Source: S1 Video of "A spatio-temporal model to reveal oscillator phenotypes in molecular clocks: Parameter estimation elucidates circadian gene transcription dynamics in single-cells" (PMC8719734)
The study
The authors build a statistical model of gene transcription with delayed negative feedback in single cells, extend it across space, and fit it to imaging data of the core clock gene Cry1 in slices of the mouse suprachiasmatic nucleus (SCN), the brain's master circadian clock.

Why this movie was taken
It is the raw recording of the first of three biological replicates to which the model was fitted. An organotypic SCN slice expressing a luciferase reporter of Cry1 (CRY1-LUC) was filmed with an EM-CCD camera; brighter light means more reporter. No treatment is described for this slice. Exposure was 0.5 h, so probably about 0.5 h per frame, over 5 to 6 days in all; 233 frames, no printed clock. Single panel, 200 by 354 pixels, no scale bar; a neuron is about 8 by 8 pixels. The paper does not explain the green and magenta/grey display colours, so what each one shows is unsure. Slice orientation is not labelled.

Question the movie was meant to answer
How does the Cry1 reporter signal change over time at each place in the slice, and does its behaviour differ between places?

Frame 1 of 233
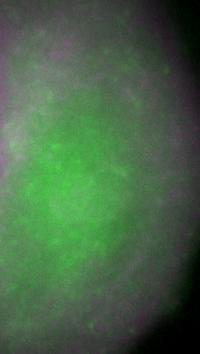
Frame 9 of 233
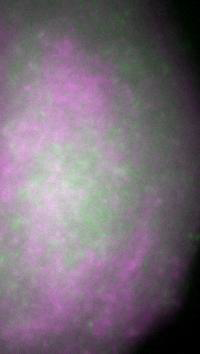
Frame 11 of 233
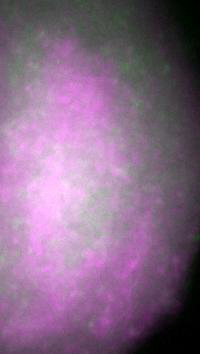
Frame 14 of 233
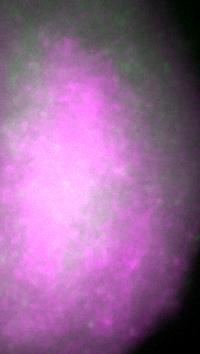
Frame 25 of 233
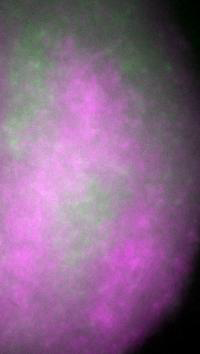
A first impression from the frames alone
The published Cry1-luc movie appears to carry a second, undescribed circadian signal. Seen: the second layer has its own waveform, a brief daily pulse with a long level trough. It has its own regional order and fades in the core while luciferase is still climbing. It therefore cannot be a static reference image or a rescaled copy of luciferase. Background: only a CRY1-LUC recording is described. Inference: a co-recorded fluorescent reporter, perhaps of neuronal calcium, fits the roughly 5 h lead in the core. If so, the recording holds paired transcription and activity data that a Cry1-only fit would not use.

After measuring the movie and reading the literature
Hidden calcium-like rhythm in published clock-gene movies
All three published Cry1 clock-gene movies contain a second daily signal, shown in green, that peaks about 5-6 hours before the clock gene; it is probably a neuronal calcium reporter, a pairing this laboratory had published in 2013, but nothing in the files names it.

What the green layer reports cannot be tested from the published files; that part of this report is inference.

The brain's master clock keeps time through genes such as Cry1, and its neurons also show a daily calcium rise that comes earlier. The first reader suspected that movies presented as Cry1 luciferase also carry a second rhythm. They do, in 3 of 3 movies.

Red and blue are one image, the luciferase; green is another. Green peaks before luciferase in 16 of 16 paired cycles, by 5.7-5.9 h over the frame and 4.8-5.6 h in the core. Its pulse is 6-8 h wide, against about 11 h for luciferase, and it falls while luciferase still climbs. The lead is not fixed: it lengthens by 2-4 frames, and clipped red peaks add uncertainty.

Could green be computed from the luciferase? Some results lean that way. Lagged red predicts much of green (R2 0.77-0.85), and in slice 1 green peaks just before the steepest luciferase rise. I did not fit a rectified derivative directly. Against a copy, green has its own lasting cell-scale texture, barely related to red, in all three movies. Radiation hits in red leave no net positive green signal when summed over a patch (191, 775 and 1449 events), although 17-18% of single patches and half of the hit voxels do show green, which I attribute to noise and video colour coding. In one patch of slice 1, and in neither other slice, green pulses twice per Cry1 cycle; scattered light is not excluded there. I put a separate recording at 95%. The claim of a separate regional order holds only partly, because the two phase maps moderately agree.

The likeliest identity is neuronal calcium, at 85%. In 2013 the same laboratory imaged GCaMP3 with Cry1-luc and found a brief calcium peak leading Cry1-luc by 5.5 +/- 0.5 h. A voltage sensor peaks at a similar time and remains possible; astrocyte calcium and glutamate peak at night.

The source paper does not mention the layer in the passages, supplement and figures I opened; Figs 2-4 were not opened. Separately, its noise prior treats red and blue as independent, but here they share hits and most fast fluctuation, and the prior is about half the temporal noise measured.

The layer is real and undescribed, but the biology it probably shows was published in 2013. What is left is practical: a probable paired record in open files. Acquisition metadata would settle it.

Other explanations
1. Computed from luciferase images (shifted, detrended, normalised, differentiated), 5%. For: lagged red predicts green with R2 0.77-0.85; green peaks 1-3 frames before steepest red rise; a rectified derivative would give a brief pulse on a flat trough and was not fitted directly; median filtering could remove hits. Against: separate lasting texture in 3 of 3, opposite baseline trend (S1, S3; red about level in S2), and in one S1 patch a green pulse while red falls.
2. Static reference plus crosstalk, under 1%. Against: green amplitude is 3.8-6.5 times smaller than red but has different shape and phase.
3. Voltage sensor, 5%. Neuronal ArcLight peaks at CT7.6, like calcium; timing alone cannot exclude it.
4. Astrocyte calcium or extracellular glutamate sensor, 3%. Against: night-phased, anti-phase to neuronal calcium.
5. Tissue autofluorescence or another reporter, about 2%. Against: discrete persistent cell-sized spots. Not tested further.

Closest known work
Nearest: PMC3666084 (opened; Brancaccio 2013). Same: laboratory, SCN slices, combined calcium and Cry1-luc imaging, lead 5.5 +/- 0.5 h, brief calcium peak. Left as new: only that the three 2021 files carry an undescribed layer consistent with it.
PMC7341843 (opened): pan-neuronal GCaMP6f with pCry1-luciferase in VIP or VPAC2 cells; same pairing, cell-type restricted.
PMC5376383 (opened by passages): astrocyte calcium and glutamate anti-phase to neuronal calcium; differs in phase.
PMC5562299, PMC5290527 (not opened, abstracts): calcium with PER2.

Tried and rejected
Lagged linear prediction: too flexible to decide, and its result favours the rival. Voxel hit test: half of hits also appear in green, so replaced by patch sums; the first version returned nothing. Global step artefact: the largest single-frame drops lie on the falling side of the pulse, but this did not address the smaller shared dips of a check. Fit to a grey mix: not supported by eye. First Eq 8 averages were minus infinity from black corners; redone on tissue. Second nightly pulse: one literature search, no match.

